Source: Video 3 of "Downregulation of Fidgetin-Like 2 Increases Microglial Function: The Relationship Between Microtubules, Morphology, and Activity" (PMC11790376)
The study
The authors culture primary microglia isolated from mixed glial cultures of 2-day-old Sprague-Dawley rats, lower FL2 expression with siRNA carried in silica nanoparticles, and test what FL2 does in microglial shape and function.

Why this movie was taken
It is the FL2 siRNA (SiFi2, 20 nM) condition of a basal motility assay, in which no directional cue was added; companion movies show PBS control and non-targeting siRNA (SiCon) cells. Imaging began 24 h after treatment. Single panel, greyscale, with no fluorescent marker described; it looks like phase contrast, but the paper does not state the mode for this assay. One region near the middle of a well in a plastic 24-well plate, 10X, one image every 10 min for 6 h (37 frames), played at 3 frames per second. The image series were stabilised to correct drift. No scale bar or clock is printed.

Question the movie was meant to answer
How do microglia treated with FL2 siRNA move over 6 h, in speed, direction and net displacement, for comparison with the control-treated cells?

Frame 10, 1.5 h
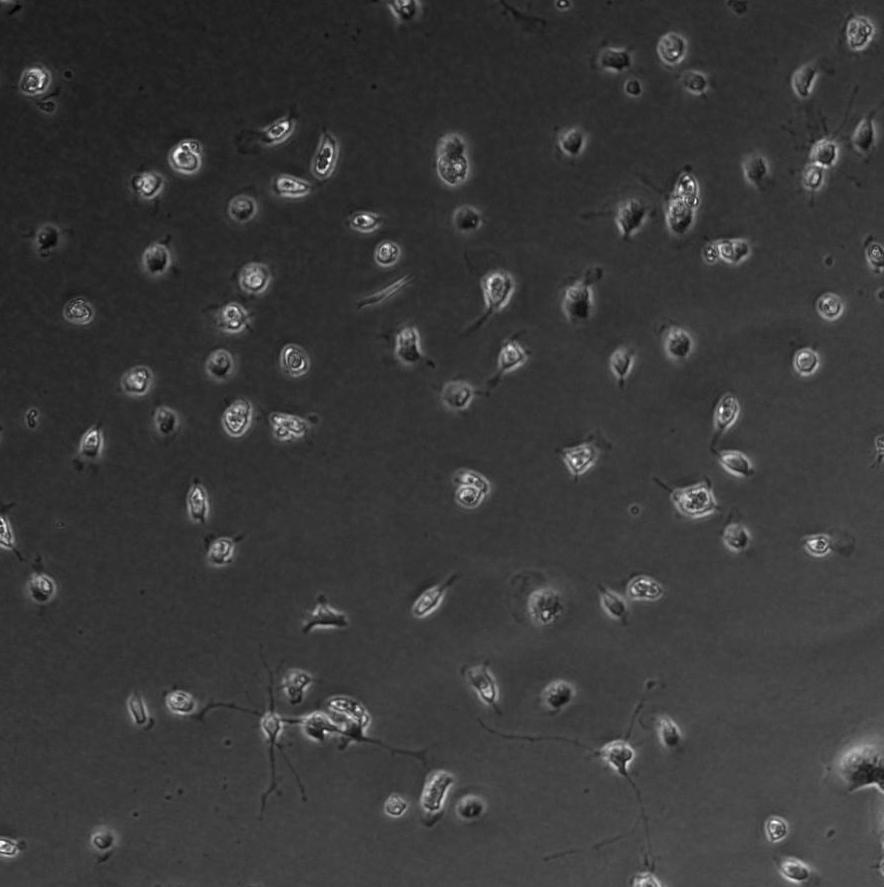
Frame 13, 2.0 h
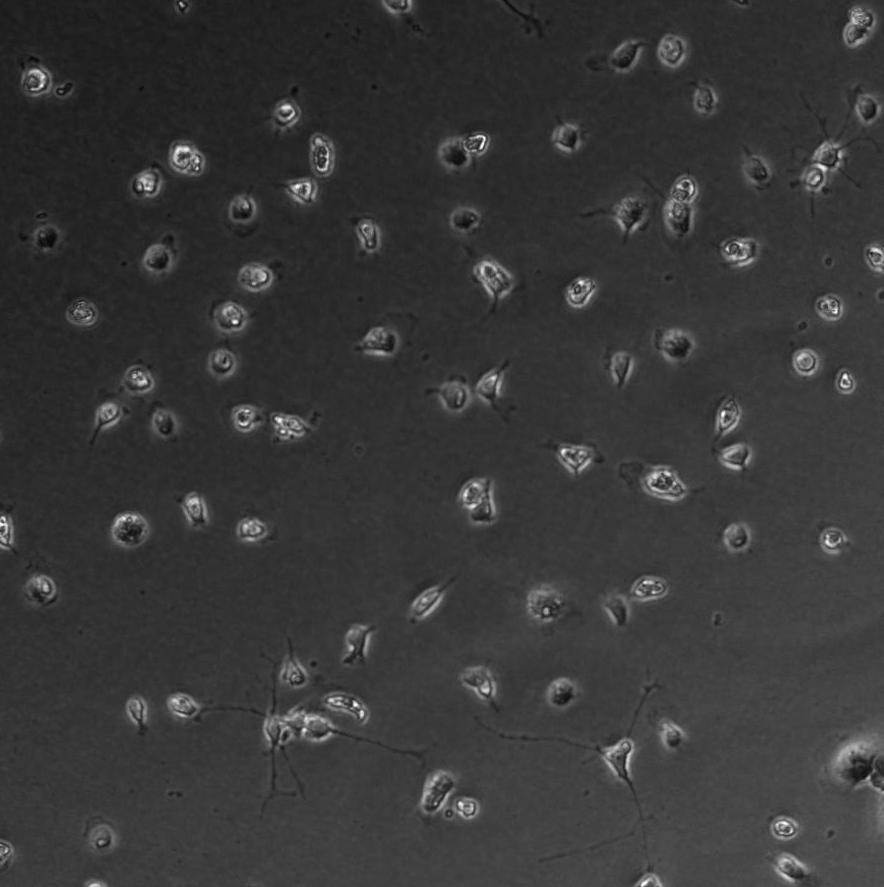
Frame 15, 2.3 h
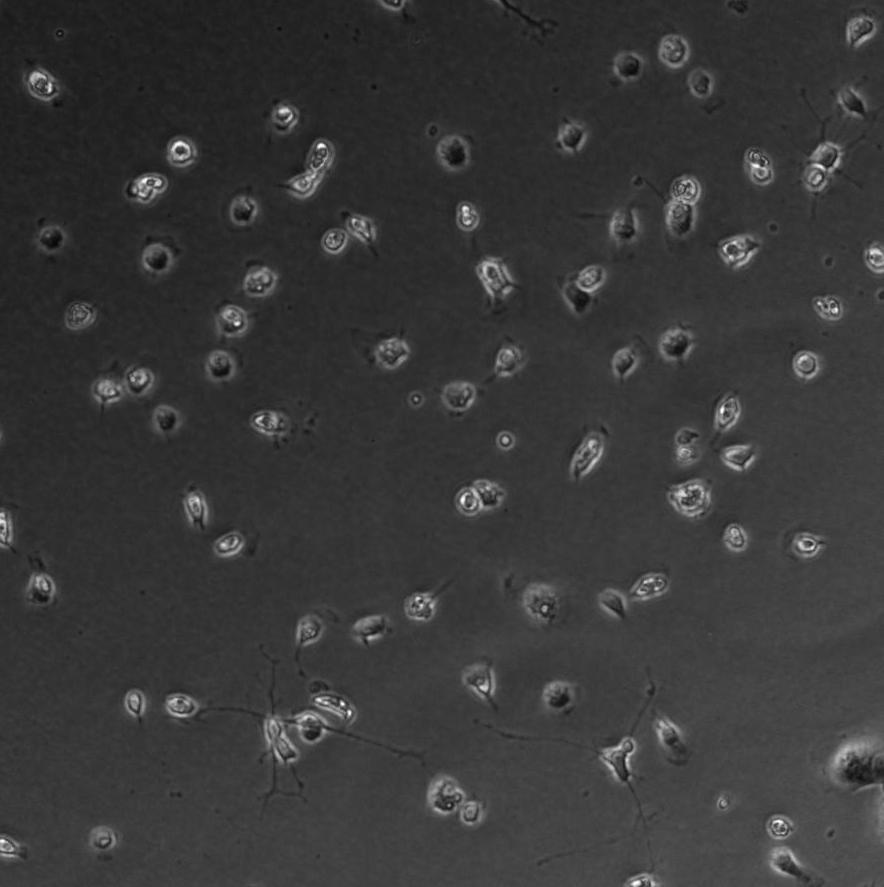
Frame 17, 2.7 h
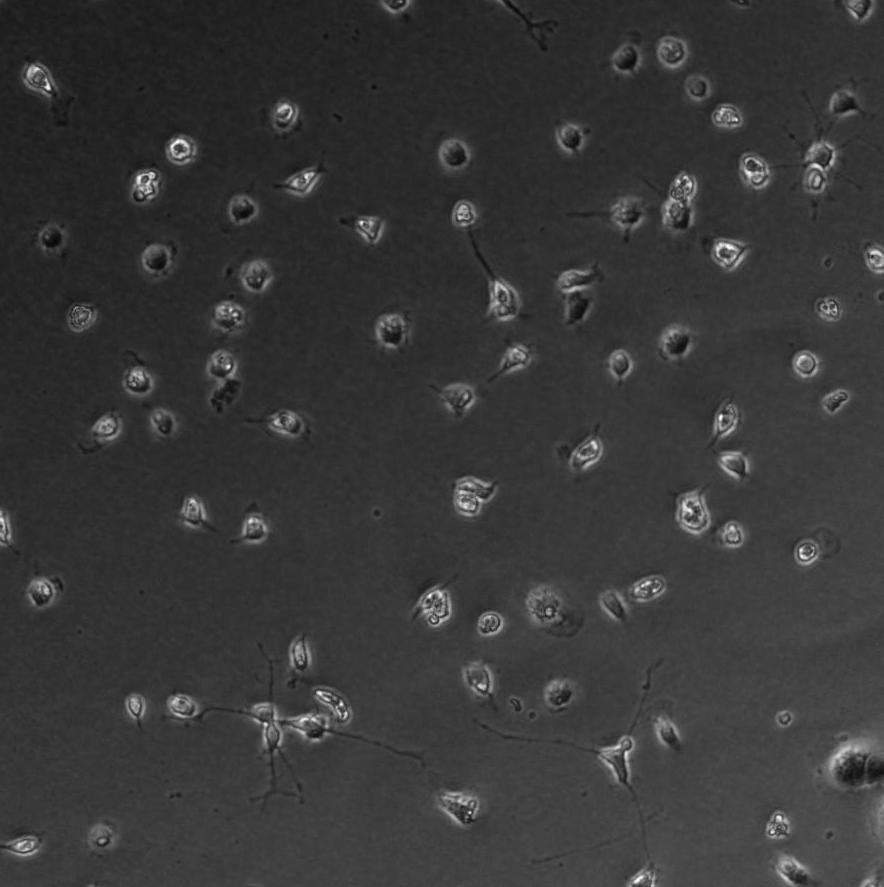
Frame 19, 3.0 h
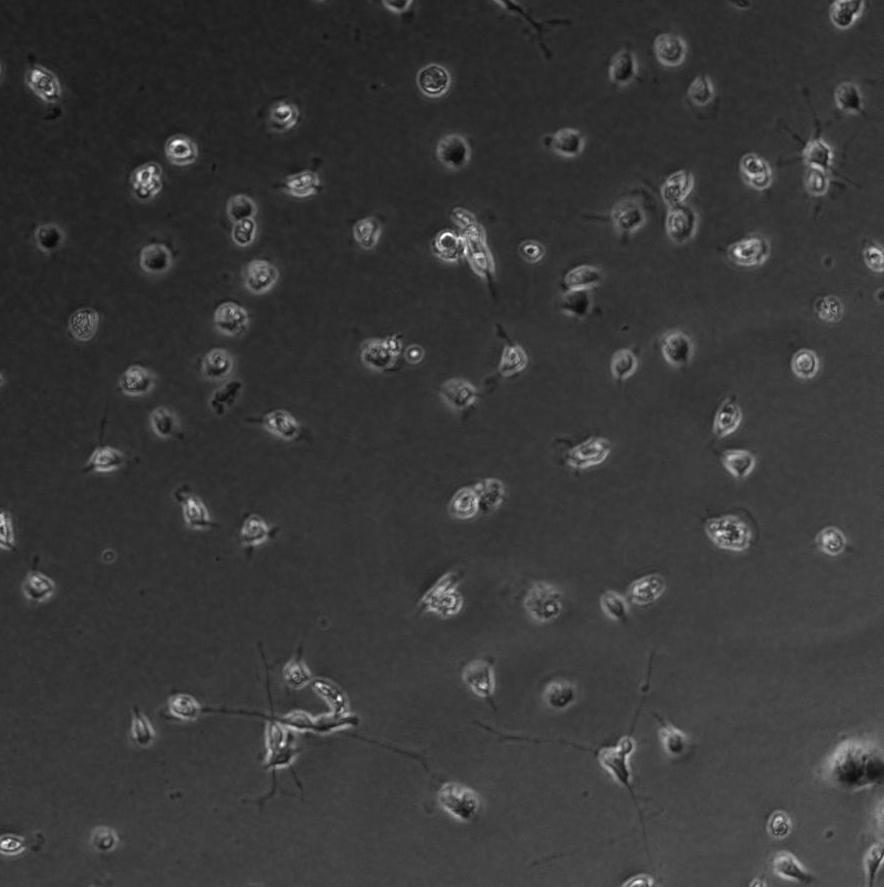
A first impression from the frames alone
A microglia sends a long process to a cell that has just turned refractile, hauls itself there, and the target is lost. Seen: a long-immobile dark cell is paler at 2.2 h and bright at 2.3 h. By 2.5 h its neighbour has a process about two body lengths long reaching it. The neighbour's body follows by 3.0 h, and the compact cell is no longer distinguishable by 3.2 h. The order is target change, reach, haul, loss. Known: microglia send processes toward injured cells that release nucleotides. Inference: this may be a directed response in an assay meant to have no cue, making part of the 'basal' motility target-driven. One event could be chance, and the vanished cell may only have detached.

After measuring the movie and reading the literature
Shuttling microglia reaches and covers a rounding neighbour
A brain immune cell already moving back and forth along one line reached a neighbour that had just rounded up, and the neighbour was then gone, but this was one event, its process pointed that way an hour earlier, and six other cells rounded up and vanished with no cell touching them.

What cannot be settled comes first: one event, no death or uptake marker, so neither attraction nor engulfment is shown.

The event itself is real. In the FL2 siRNA movie a compact cell, still and dark for two hours, turns bright between 2.2 and 2.3 h (about 9, 40, then 72 grey levels). A thin process joins an angular microglia to it at 2.5-2.7 h, and the microglia's body covers the site by 3.2 h. When it backs off at 3.8 h the site is bare. Drift is at most a pixel.

The proposed order fails. The first reader named 'process present before the target changed' as a refutation. From 0.3 to 1.0 h the same cell already held a long process aimed at the still-dark target, stopping short of it. The cell was also shuttling: its body ran 61, 111, 65, 90, 17, 67, 14 and 9 pixels from the site, with 91% of its variance on one line before the change. During the 'reach' the body moved away, and it later came back to an empty site.

Comparison cells point the same way. Of 7 viewed cells that rounded up and vanished, 6 had no cell touching them in any frame viewed; of 4 that first turned from dark to bright, 3 were untouched. Around 9 rounding or brightening sites neighbours came closer by a median 5 px, against 4 px at 565 static-site samples; only this event is a real approach. Three PBS cells haul themselves along a process with no target.

Some results go against me. Before the change the cell never came within 59 px; afterwards it was within 25 px in 13 frames. Wide shuttling is uncommon, 10 of 140 long tracks. And the cell's 9% later area gain, which I first read as uptake, is matched by 16 of 49 other cells, so it says nothing. I put coincidence at about 60%, a directed response at 35-40%, and uptake of the target near even.

The source paper notes back-and-forth movement in all groups and says cells that touched another cell or phagocytosed debris were excluded, so the suggested consequence was anticipated. The nearest work I opened, PMC9674339, shows microglia contacting dying neurons with long branches or by migrating; PMC11524473 shows microglia clearing dead microglia. What is left is one unlabelled instance: a real encounter, ordinary in its parts, with suggestive timing only.

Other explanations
Directed find-me response (first reader): about 35-40%. For: contact follows brightening by 10-20 min and the deepest visit comes after it. Against: process already aimed there, return without target, 1 of 9 comparable sites with a real approach. A weak effect is not excluded by 9 sites.
Target detached and floated off: about 45% for its fate. A refractile round body lies beside the effector at f19 only, a dark round cell at f23 only. The f19 body is not the target, which is still visible; the f23 body might be. About 0.03 short-lived objects per frame are expected within 45 px of a point.
Target walked off or fused with the effector: about 5%; no second cell leaves the site in f20-26 except possibly the f23 body.
Drift, focus or spliced frames: excluded.

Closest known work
PMC11790376 (opened, source): back-and-forth movement in all groups; contact and debris phagocytosis used as exclusion criteria. This event is not described.
PMC9674339 (opened, passages; nearest): zebrafish microglia contact apoptotic neurons with long branches, and switch to migrating towards targets when microtubules are depolymerised. Same: long-process contact, body movement to target as an alternative. Differs: in vivo, labelled dying neurons, phagosomes seen.
PMC11524473 (opened, passages): zebrafish microglia clear dying microglia in time-lapse. Differs: labelled, in vivo, death shown.
PMC4553390 (opened, passages): microglia engulf laser-ablated zebrafish neurons; imposed injury.
Left as new: only a single unlabelled instance in rat culture, with cause and fate unshown.

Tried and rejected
Effector area gain as evidence of uptake: dropped, 16 of 49 other cells gain as much. Automatic brightness-switch detection missed two clear PBS cases found by site loss and included a landing floater and merged cells, so its counts are not used as rates. Process-tip ridge detection picked up halos and debris; tips were read by eye. Automatic 'loss sites' mix cells that walk off with cells that vanish; the cited cases were viewed. The approach test uses soma centres, so it is blind to a process that reaches without the soma; at the viewed sites none was seen.

